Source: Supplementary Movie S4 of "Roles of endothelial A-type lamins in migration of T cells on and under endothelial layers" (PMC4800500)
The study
The authors grow aligned, confluent layers of mouse endothelial cells (bEnd.3) on nanogrooved surfaces, inflame them with TNF-α, and perfuse activated mouse CD4+ T cells (DO11.10 blasts) over them in a flow chamber. They track T cells on top of the layer and T cells that have passed through to its underside, and test what lowering endothelial A-type lamins does to this movement.

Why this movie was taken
It is a test of adhesion, with a high concentration of antibody against LFA-1, a T cell integrin that binds ICAM-1 on endothelial cells. The image is greyscale, apparently DIC, with no fluorescent marker. In the authors' DIC images, T cells on top of the layer have a dark shadow and those underneath do not. Yellow arrows are in the first frame; the legend does not explain them. It also does not say when antibody was added or whether the endothelium had siRNA. Single panel; clock in mm:ss, 00:00 to 30:00, 121 frames (about 15 s apart). Scale bar 10 µm.

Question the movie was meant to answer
Does blocking LFA-1 affect the migration of T cells underneath the endothelial layer, and if so how?

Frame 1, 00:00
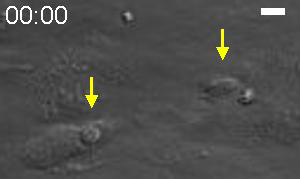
Two arrowed cells, probably the T cells to be followed, sit within a confluent endothelial layer whose faint streaks run mostly along one axis, as expected of cells aligned on nanogrooves. TNF-α makes endothelium display more ICAM-1. Activated CD4+ T cells grip it through LFA-1, which links to their actin cytoskeleton, so they can arrest, crawl and cross the layer. Once beneath, a T cell is squeezed between the endothelial basal membrane and the substrate, sheltered from flow. There it might still pull on LFA-1 ligands, or it might rely on other adhesions or on actin-driven pushing against its confining walls. Antibody against LFA-1 tests which matters, provided it reaches the underside.

The two cells differ in shape. One is rounded, about 8 µm across, beside a broad oval swelling that is probably an endothelial nuclear region. The other is flattened and elongated, roughly 15 µm long, a shape that fits confinement or active spreading. Neither casts the crisp dark shadow of a cell on top, although the relief around both leaves their level uncertain. A small, strongly shadowed body touching the elongated cell could be a separate object on top, or the last part of that cell still above the layer: in the authors' Movie S1, a T cell in the act of crossing briefly shows a flat, shadowless part below and a small shadowed knob above. One frame cannot show motility, or whether the rounded cell has lost its grip or is simply pausing.

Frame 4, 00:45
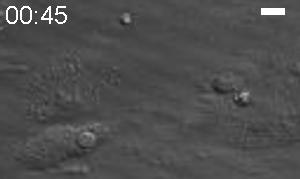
The elongated T cell is changing shape, drawing in and rounding up while staying close to where it was. Its thin end, on the side away from the shadowed body, loses definition by 00:30 and is gone by 00:45, so the cell shortens from about 15 to roughly 10 µm. Withdrawal within half a minute is fast enough for actomyosin contraction, probably pulling in a protrusion or tail whose adhesions failed to hold. LFA-1 blockade could cause that, but motile T cells retract routinely, and a single retraction cannot separate the two. The darker rim fits a thicker, rounder cell, but it also keeps alive the possibility that this cell lies on top.

The rounded T cell stays round and shows almost no crawling: most of its small shift is shared by the endothelium and nearby bodies, which points to field drift. It sends out no clear protrusion, yet it remains beside the same endothelial swelling, so it is held by residual adhesion or by confinement. The shadowed body stays next to the shortening cell without retracting with it, which favours a separate object.

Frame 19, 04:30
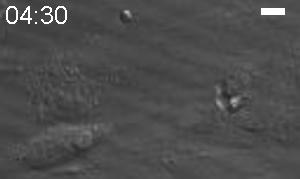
The T cell beside the shadowed body keeps remodelling itself but barely travels, so its cytoskeleton is still working while little of that activity becomes crawling. Its margin broadens by 01:30, fades into a low profile around the body by 02:30, regathers by 03:15–04:00, then spreads again, with bright crescents on its far side at 04:30. Changes within 30–45 s fit cycles of actin protrusion and actomyosin retraction. Net displacement is only about 5 µm in nearly four minutes, whereas activated T cells typically crawl several micrometres per minute. Weak traction under LFA-1 blockade would explain this; confinement or an ordinary pause could too.

The shadowed body shifts about 5 µm with this cell while the endothelium stays put, so my earlier preference for a separate object is weakened: it may be attached to the cell or part of it.

The rounded T cell loses and regains its outline without leaving its place. It narrows to a small bright disc by 01:45, blends into the endothelial swelling from 02:15 to 03:00, is back as a rimmed disc about 7 µm across by 03:15, and is faint again at 04:30. It is probably flattening and re-rounding, or settling and rising beneath the endothelium, though focus may contribute.

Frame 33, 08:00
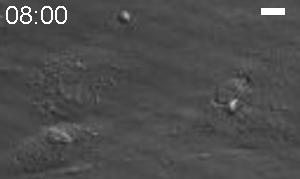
The rounded T cell has started to travel, so it is neither permanently held nor unable to move. It is a compact disc again by 04:45–05:15, slides about 4 µm along the endothelial swelling by 06:45, then lengthens from 07:00 and runs on along the swelling's long axis. It ends roughly 10 µm from its 04:30 position, about 4 µm of that in the last 30 s, while the field drifts only about 1 µm. The end of the swelling it has left loses its relief by about 06:00–08:00, as if endothelium propped up by the cell were relaxing behind it, though this is a guess. It still lacks a strong shadow, which fits a cell beneath the endothelium. It could be using incompletely blocked LFA-1, other adhesions, or pushing against its confining walls.

The other T cell explores without relocating. It gathers at 05:00, flattens, then sends a rounded lobe away from the shadowed body, reaching about 18 µm by 07:30, and by 08:00 has drawn back to about 12 µm. The body barely moves and stays at the base throughout, as if it were an attached rear or an obstacle. Actin-driven extension therefore persists, but the front probably lacks the grip, or the rear the release, to move the cell forward.

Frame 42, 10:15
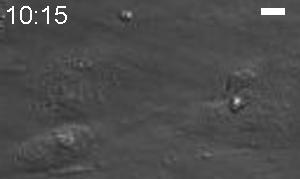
The T cell beside the shadowed body goes through another full cycle of spreading and withdrawal without moving off. From 08:30 to 09:30 it flattens into a broad, low sheet about 20 µm across, reaching out on two sides of the body. By 10:00 most of this sheet is gone, and at 10:15 a more compact lobe stands on the body's far side. A thin streak on the retracting side at 10:00 could be a stretched remnant still stuck down, though an endothelial streak would look similar. Slow spreading followed by loss within 30 s suggests that actin can still extend the front, but contraction pulls it back before adhesion secures it. The body stays put, as an anchored rear or obstacle would.

The rounded T cell continues its run and then turns back. As a bright, elongated patch it moves about 4 µm further along the endothelial swelling by 09:30, shortens from 09:45, and by 10:15 has come back some 6 µm as a rounder form, while the endothelium beside it drifts less than 1 µm. The return is as fast as the outward run, several micrometres per minute, so this cell still generates traction or pushes against its walls. What fails is persistence: it reverses within a few minutes, as a searching or trapped T cell might.

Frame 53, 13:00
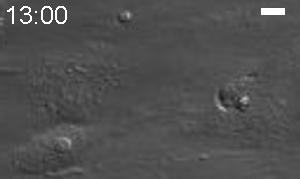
The T cell beside the shadowed body redirects its protrusive activity without leaving the site. From 10:45 to 11:30 its lobe thins into an arm reaching about 17 µm from the body at 11:00 and 15 µm by 11:30. By 12:00 a low sheet spreads from the arm's base toward a new side, and by 13:00 a compact lobe with a sharp, curved edge stands there, roughly a quarter-turn from the old direction. A remnant of the arm persists, probably still adherent or slow to withdraw. The cell can therefore build a new actin-driven front, but does not turn it into sustained travel, as expected if traction is weak, though ordinary searching looks similar. The body shifts about 3 µm away from the new lobe, beyond field drift, which favours it being attached to the cell or pushed by it over a fixed obstacle.

The rounded T cell finishes its return and stops. It slides about 2 µm further back by 10:30–10:45, rounds into a rimmed disc about 6 µm across within the endothelial swelling, and then moves no more than 2–3 µm to 13:00. Its run out and back has given way to a pause, still without the dark shadow of a cell on top.

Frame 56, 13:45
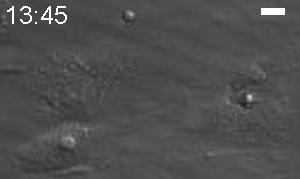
The T cell beside the shadowed body abandons its newest front and shifts its activity back toward the side of its earlier arm. The lobe's sharp, curved edge breaks up by 13:15, and by 13:30 the lobe has shrunk to a taper ending in a bright point, which is faint by 13:45. The taper could mark a last attachment holding briefly while actomyosin draws the rest in, although a folded margin could look the same. Meanwhile a low, rounded edge appears on the arm side and lies about 12 µm from the body at 13:45, so the arm remnant has probably broadened into a front again. Switching fronts within 45 s shows that polarity is still flexible, but no side yet pulls the cell away. Poor grip under LFA-1 blockade would fit, as would confinement or tethering at the body, which moves only with the field drift.

The ring taken for the rounded T cell also keeps its place in the endothelial swelling, so its pause continues.

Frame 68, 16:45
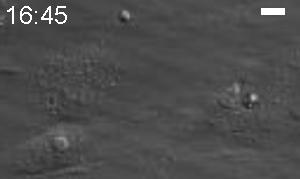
The T cell beside the shadowed body switches fronts twice more and again gains little ground. Its arm-side front is briefly real: by 14:15 it has a sharp, bright crescent about 10 µm from the body. By 14:45 the front has collapsed to a stub, and a rounded, granular lobe has formed on the side abandoned at 13:30. This lobe holds longer, reaching roughly 14 µm by 15:15 and keeping a crisp edge to 16:15, before breaking up by 16:45 into a faint arc and a bright fold, probably a partial withdrawal.

As this lobe grows, the body shifts about 3 µm the opposite way relative to the field, repeating what happened at 13:00. That makes mechanical coupling more likely: an advancing front should drag its rear forward, so the lobe may be pushing without firm grip. LFA-1 blockade would fit, but one cell without a control cannot show it.

The ring taken for the rounded T cell shifts at most about 2 µm within the endothelial swelling, so its pause largely continues.

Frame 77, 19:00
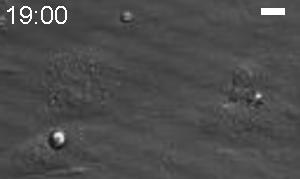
The rounded T cell abruptly regains height and sphericity while staying almost in place. Its ring inside the endothelial swelling is faint until 17:30, becomes a bright disc about 6–7 µm across between 17:45 and 18:00, and by 18:15 has a crisp dark shadow that persists to 19:00. Other bodies in the field show no matching rise in contrast, so a focus change is unlikely to account for it. Relative to the field the cell moves only about 2–3 µm. A dark shadow is the authors' sign of a cell on top, and in their Movie S1 the opposite change, from round and shadowed to flat and shadowless, takes about 40 s as a T cell crosses downward. Emergence onto the endothelium would therefore fit, and so would rounding by cortical contraction after losing grip; rounding with damage or death is possible. No passage through the layer is visible, so the cell's level can no longer be assumed.

The T cell beside the shadowed body keeps exploring: it flattens at 18:00, reaches about 19 µm from the body at 18:15, then partly withdraws as a granular lobe forms on another side by 19:00. The body shifts about 2 µm further away from these lobes, so protrusion again fails to become forward travel.

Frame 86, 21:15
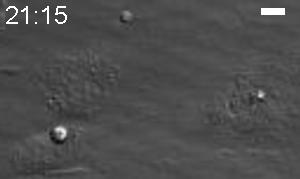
The rounded T cell has taken up a stable, nearly spherical form and is neither re-spreading nor re-flattening. It stays about 7–8 µm across, with a bright face and a crisp dark shadow throughout, so a fleeting focus change is unlikely to explain its appearance at 19:00. Relative to the field it slides only about 1–2 µm along or over the flank of the endothelial swelling, with no visible front or tail. A contracted cortex with little adhesion fits, and so does a position on top of the endothelium. Since flow has not swept it away, it probably keeps some attachment or shelter.

The T cell beside the shadowed body switches fronts again: its lobe is compact at 19:30, thins to a ridge by 20:00, and a low sheet then spreads on an adjacent side, with a curved edge about 15 µm from the body by 21:00–21:15. The body shifts only about 1 µm, so actin-driven searching continues without relocation.

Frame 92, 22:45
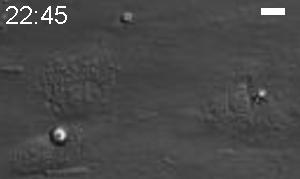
The T cell beside the shadowed body trades a low, extended front for a thicker one closer in, and again does not leave its site. The curved edge seen at 21:15 narrows to a bright fold about 14–15 µm from the body by 21:30, is still there at 21:45, and is lost by 22:00. A short ridge then rises on an adjacent side nearer the body, and by 22:45 it has broadened into a tall, streaked lobe some 6–14 µm from it. Actomyosin contraction has probably folded in a poorly anchored sheet and gathered the cytoplasm, although fresh protrusion may also feed the lobe. The body moves only with the field, so this cycle lacks the backward shift seen at 13:00 and 16:45; pushing against the body is not a constant feature.

The rounded T cell remains spherical, strongly shadowed and within about 1 µm of its place, so it is stably held but not crawling. The granular endothelial region above it keeps its outline, with no sign of a T cell passing through.

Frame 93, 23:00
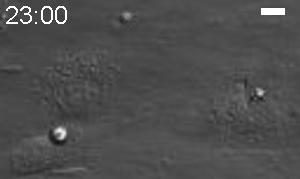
The T cell beside the shadowed body seems to be already losing or lowering the lobe it had just built, so this front too gains no ground. The lobe's outer streaks, about 14 µm from the body at 22:45, are no longer distinct, leaving a narrow ridge with a sharp dark inner edge roughly 5–9 µm away. Actomyosin contraction drawing in a poorly held front would fit, but so would the lobe flattening into a thin sheet with too little relief to see, and a single 15 s step cannot separate them. The body shifts less than 1 µm toward the lobe, too little to count as the rear being pulled forward.

The rounded T cell stays spherical, strongly shadowed and in place, moving only with the field. The granular endothelial region above it changes in fine texture without a new outline or a travelling edge, so this is not evidence of a T cell moving beneath it.

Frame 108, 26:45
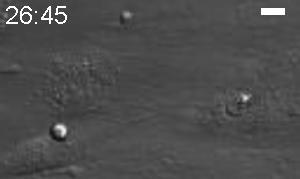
The T cell beside the shadowed body finally gains a little ground: the body moves toward the lobes instead of away from them. The ridge seen at 23:00 is soon lost and a low lobe shows on the body's near side by 24:00; another lobe on an adjacent side at 25:00 is gone by 25:30. By 26:00 a rounded, granular lobe again stands where the 24:00 lobe was, and by 26:45 it is compact, with a dark, curved edge. The body advances roughly 6–7 µm toward that side while the field barely drifts, about 40% of it after 26:00. The lobe's outer edge does not advance meanwhile, so this is mainly a rear being drawn in, probably by contraction against a front that holds, and it favours the body being part of, or attached to, the cell. Some traction therefore probably persists, through unblocked LFA-1 or other adhesions, but one short step is not sustained migration.

The rounded T cell stays within about 2 µm of its place, yet at 25:30 it briefly draws out to a point toward the granular endothelial region, and is round again by 26:00. A short protrusion or bleb would fit, making death less likely, although passive pulling remains possible.

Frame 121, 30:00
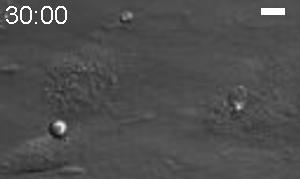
The T cell beside the shadowed body ends its short advance and turns around. The body travels about 3 µm further toward the 26:45 lobe while that lobe shortens, and by 27:45–28:30 the two form one compact mass. Contraction has probably drawn front and rear together, which strengthens the case that the body belongs to the cell or is attached to it. By 29:00 a small lobe rises on roughly the opposite side, and by 30:00 it is a rimmed, rounded form reaching about 8 µm from the body, which has slid another 2 µm or so away from it. Polarity has probably reversed, so the gain is not consolidated.

The rounded T cell stays spherical, strongly shadowed and within about 1–2 µm of its place.

Over 30 minutes, actin-driven shape change therefore outlasts LFA-1 blockade while productive travel is scarce. That fits a need for LFA-1 traction, but uncertain cell level, two cells and no untreated control leave it unproven.

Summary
CD4+ T cells pull on ICAM-1 through LFA-1, linked to their actin cytoskeleton. Beneath an endothelial layer they could also push on confining walls or use other adhesions.

With antibody against LFA-1, both arrowed cells, apparently underneath at first, changed shape far more than they travelled. The elongated cell drew in by 00:45, then repeatedly extended and withdrew lobes up to about 20 µm long (08:00, 10:15, 16:45, 22:45). Its fronts often collapsed within 15–45 s, probably through actomyosin contraction outpacing adhesion. Its spread part ended only about 8 µm from its start. A short advance of its rear around 26:45 reversed by 30:00.

The rounded cell did travel for a while: it ran along the endothelial swelling from about 05:00 to 09:30, reaching about 17 µm from its start, came back about 8 µm by 10:45, then stopped. Between 17:45 and 18:15 it abruptly became nearly spherical and strongly shadowed. It stayed so to 30:00, moving little, apart from a brief pointed extension at 25:30. The endothelial layer showed no obvious opening, though a small gap could be missed.

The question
Partly. Under LFA-1 blockade these cells rarely turned shape change into lasting travel: after 30 minutes one was about 8 µm and the other about 13 µm from its start. In the companion movies, which mention no such antibody, a T cell beneath control endothelium covered about 28 µm in two minutes (Movie S5), and one that had just crossed moved 7–8 µm in its first two minutes below (Movie S1). The same group cites this study as showing that anti-LFA-1 stopped T cell crawling beneath the layer, through loss of grip on basal ICAM-1 (PMC5810271). The movie fits LFA-1 supplying traction underneath, while protrusion and retraction continue without it (08:00, 16:45, 22:45, 30:00). It also shows that movement is not wholly abolished: the rounded cell's run out and back reached several micrometres per minute before 10:45, perhaps before the block was complete or by other adhesions.

The movie alone does not show a change caused by the antibody: it has two cells, no untreated comparison of its own and no stated time of addition. Obstacles can also stall T cells without antibody, as beside the lamin-depleted nucleus in Movie S6 (about 7 µm in six minutes). The rounded cell's dark shadow from 18:15 means it may no longer be underneath.

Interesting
1. The shadowed body swings around the elongated cell. Between 08:00, 22:45 and 30:00 it moves back and forth by about 12 µm while the lobes stay in nearly one place. It may be a tail, a particle carried as polarity reverses, or a part of the cell still above the endothelium: a crossing T cell in Movie S1 looks much like this, but only briefly, so this would mean a crossing that never finished. Confidence is moderate that it is coupled to the cell, low on what it is. Membrane and uropod labels with interference reflection imaging would distinguish these.

2. The rounded cell becomes spherical and shadowed at 17:45–18:15. It may have lost adhesion, returned to the upper surface, or been damaged. The change is clear and abrupt, the reverse of a crossing T cell in Movie S1 and about as quick, but its cause is not shown. Confocal stacks with labelled endothelium and a viability dye would decide.

3. Both cells reverse instead of persisting: one keeps switching fronts, the other runs along the swelling and comes back. Adhesion through LFA-1 may stabilise polarity as well as provide grip. Confidence is low, because searching T cells also turn. Tracking many labelled-actin cells beneath the layer with control or blocking antibody, on grooved and flat surfaces, would test this.

